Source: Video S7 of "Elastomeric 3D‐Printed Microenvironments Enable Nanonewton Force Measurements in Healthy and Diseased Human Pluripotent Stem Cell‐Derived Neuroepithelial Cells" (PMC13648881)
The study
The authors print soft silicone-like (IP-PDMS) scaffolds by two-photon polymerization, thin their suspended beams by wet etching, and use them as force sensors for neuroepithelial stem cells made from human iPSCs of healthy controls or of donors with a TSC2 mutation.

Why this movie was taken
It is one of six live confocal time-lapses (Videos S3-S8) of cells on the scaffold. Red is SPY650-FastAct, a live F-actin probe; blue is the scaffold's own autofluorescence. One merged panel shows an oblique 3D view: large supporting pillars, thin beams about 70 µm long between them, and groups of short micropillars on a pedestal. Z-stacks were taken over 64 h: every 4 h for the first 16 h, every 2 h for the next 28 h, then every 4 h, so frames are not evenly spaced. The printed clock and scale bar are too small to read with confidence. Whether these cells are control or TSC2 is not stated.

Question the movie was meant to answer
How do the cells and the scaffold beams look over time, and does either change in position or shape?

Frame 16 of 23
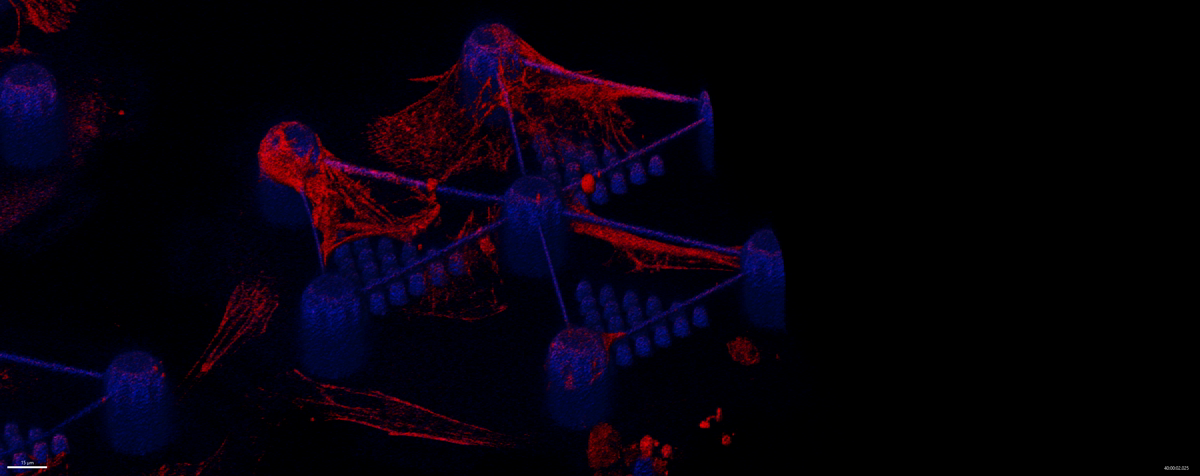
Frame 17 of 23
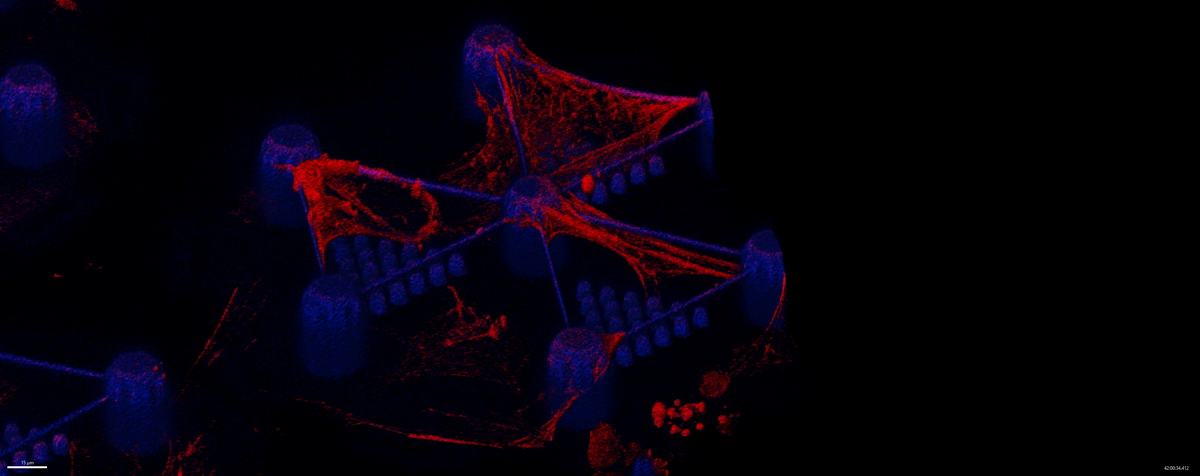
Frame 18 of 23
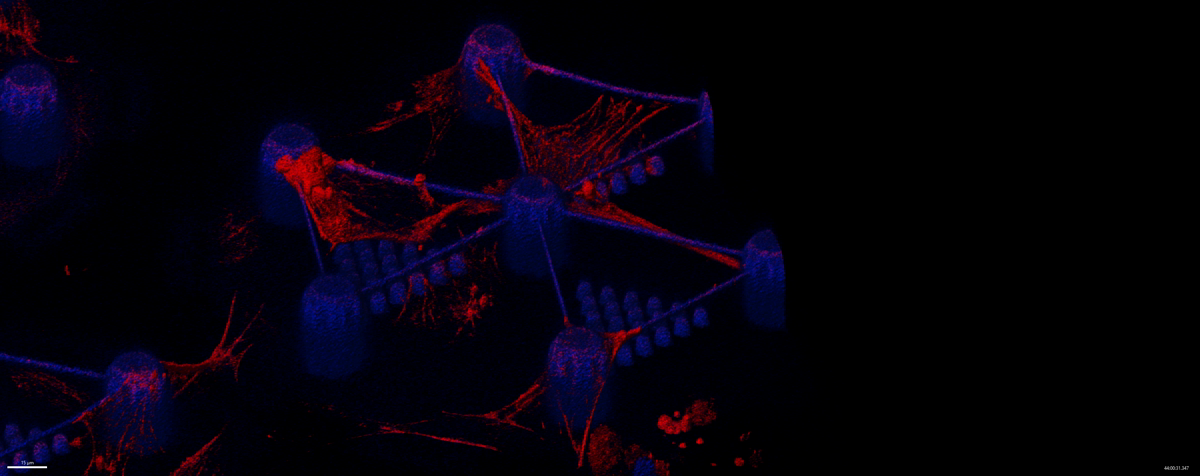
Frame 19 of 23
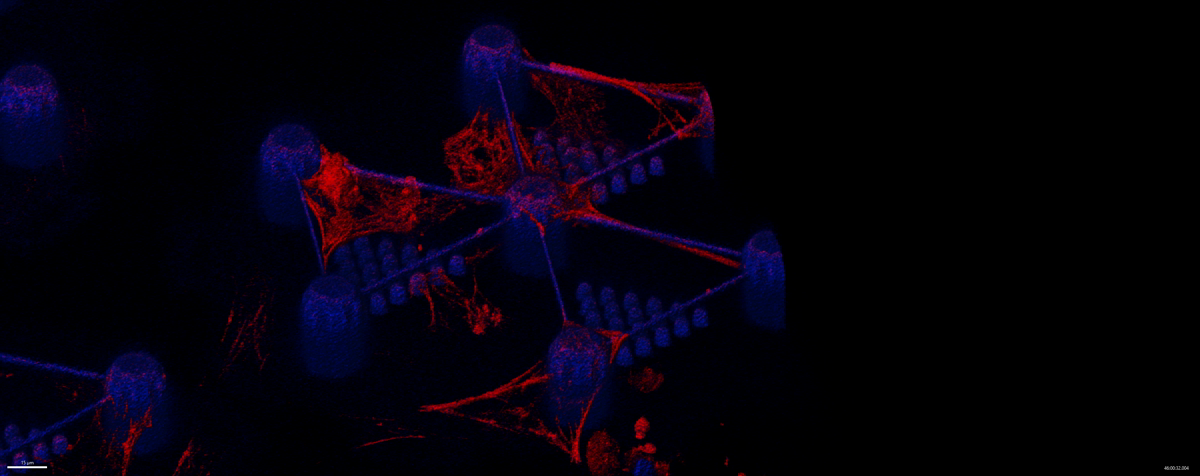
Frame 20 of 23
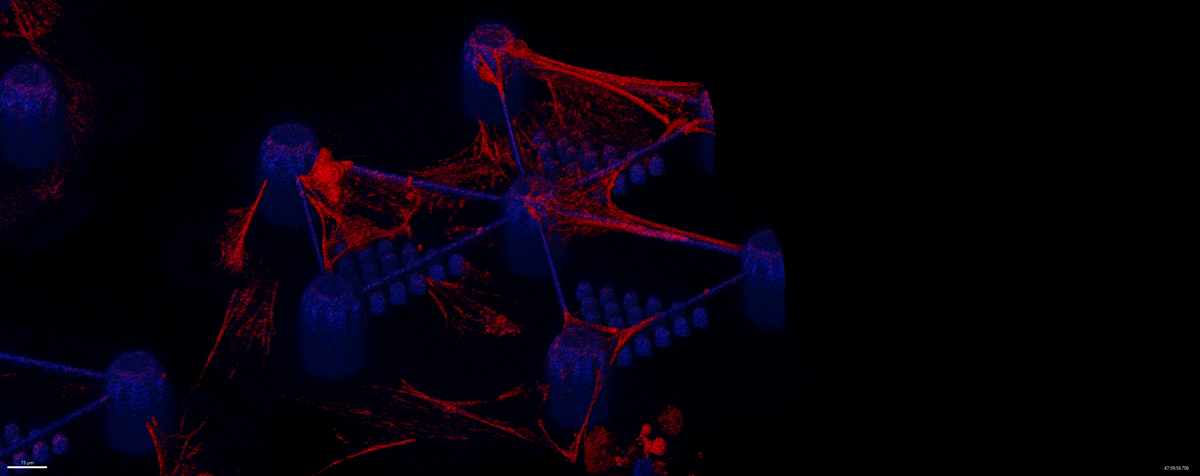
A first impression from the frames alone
Beam stays at its largest bend after the visible cell hold is gone, then is straight at the next scan. The notes measured a bow of about 1.4 µm with a bay-filling sheet (17), about 1.5 µm with no actin seen pulling the beam's middle (18), and none at 19, when cables run along it. If the cell had simply let go, an elastic beam should recover at once. Three readings are possible: thin tethers with little probe signal still carried the peak load, the thinned polymer recovers slowly, or release happened during the slow z-stack. Slow recovery would mean that some bends record past rather than present pull. Strands pointing at the lost anchorage at 18 resemble retraction fibres.

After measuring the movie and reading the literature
Beam stays bent after most actin pulls back
In one recording, one soft printed beam stayed fully bent at the scan after most of a cell's visible actin had pulled back from it, probably because thin strands that the actin dye barely shows were still pulling, and it was straight at the next scan.

Tests that are missing or went against me come first. Nobody has timed how an etched beam recovers, no membrane dye was used, and scans are hours apart. When I tested for actin contact column by column, I did not find it: at frame 18 actin runs unbroken from beam to strand in 1 of 46 columns in the top view (S3) and 13 of 46 in an oblique view (S5). My first submission said that the strands reach the beam; that was too strong.

What is seen is one event on one beam. A cell sheet fills the bay at frame 17 and bends the beam by 1.93 µm. At frame 18 most of the sheet has withdrawn, yet the bend is 2.01 µm, not distinguishable from before. At frame 19 the beam is straight while cables lie along it. Three blue-only renderings agree, and pillars and two neighbouring beams stay put. All the videos opened show the same recording, so this is not repetition. Among 19 trustworthy bowed beam-frames it is the only one with actin beside less than 30% of the pulled side.

Three measurements favour a live pull. Strand tips point at the bent stretch and lie about 1 µm from the beam's edge at their closest in S3. The bow's peak moves toward them, from 0.525 to 0.578 of beam length, clearly in S4 and only in direction in two oblique views. The bend loses no height. In S4 the fitted load moves from 0.52 to 0.71 for every endpoint and baseline tried, 24 of 24, but one oblique view places it at 0.56 with wide error. The misfit to a scaled copy of frame 17 is no larger than in other bowed pairs, so it proves nothing alone.

I infer, at about 70%, that the retreating cell still pulled through thin links that the actin probe barely shows, then let go. Slow polymer recovery stays at about 12%: published creep of unetched IP-PDMS ends in about 20 s, yet the etched beam in medium has no timed unloading data (Fig S10). Release during the stack is unlikely, since the listed settings imply minutes at most. Another unseen hold is possible.

The source paper reports recoil within 2 h as cells leave (Fig S13), the nearest known result; its text does not describe this event, and its main figures could not be viewed. Stretch and sudden recoil are also known in fibre matrices. What is left is one beam, at one time, whose visible actin contact was a poor guide to its bend.

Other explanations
1. Slow polymer recovery (about 12%). For: mostly no actin bridge; the paper calls IP-PDMS viscoelastic when hydrated; no unloading test exists (Fig S10 viewed, a check, shows one force curve per surface and no timed recovery). Against: no height loss and a shifted peak, though release just before the scan, after the cell had shifted its pull, could mimic both. Printed IP-PDMS shows about 20 s of primary creep and none noticeable over 1 h, on an unetched cylinder. Stiffness is steady over 53 h, which is not recovery. Correction: I earlier cited the left beam's relaxation between f18 and f19 as support; actin lies along 88% and then 100% of it, so it is not an unloading test.
2. Release during the z-stack (about 3%). Table S3: resonant scan, 95 planes, 2048 lines, 4x averaging; assuming a roughly 8 kHz resonant scanner, a stack takes a few minutes at most (inference), short against 2 h.
3. Another hold: a cell poorly shown by the probe, or the actin patch at the pillar end (about 12%). Against the patch: it sits on the outer side at 0-0.2, while the load fits at 0.7.
4. Registration or rendering error (under 3%). Against: three blue-only renderings, steady pillars and neighbours.

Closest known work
Nearest opened: PMC13648881 (source), Fig S13: recoil within a 2 h interval as a cell leaves, same scaffold. Left as new: one beam, at one time point, with undiminished bend while visible actin has mostly withdrawn.
PMC6414652 (passages opened): cells stretch soft fibres, then adhesion failure gives sudden recoil; same hold-then-release logic, other cells and matrix.
PMC10675433 (passages opened): 2PP IP-PDMS creep about 20 s, none noticeable for 1 h; unetched cylinder.
PMC12557527 (passages opened): suspended 2PP fibres as force sensors, PEGDA described as purely elastic; no matching lag in those passages.
Search hits not opened: PMC8618069, viscoelastic bending recovery of photopolymer nanowires; PMC13335583, elastic traction analysis can misread forces on viscoelastic substrates. No search hit reported the same event; searches were few and covered titles and abstracts.

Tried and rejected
- Merged main movie trace: red overlay hides the beam at f19-21; replaced by blue-only S4, S6, S8.
- My own claim that strands reach the beam: withdrawn after the gap test. The a check version for S5 used a centreline offset from the beam.
- Scaled-copy residual as proof of a live pull: withdrawn as proof; 0.30 px is within the 0.22-0.70 px of the 8 other pairs.
- Left beam f18-19 as an unloading control: withdrawn, actin still beside it.
- Nine-beam ghost-bow survey: no-actin hits on beams E and F carry the peak near the trace end and jump between frames, judged trace failures by their numbers; beam B f6 (-2.1 px, 14% red) is in the dimmest red frame. Not counted.
- Clock unreadable. Three searches on retraction-fibre tension and suspended-fibre forces found no closer case.

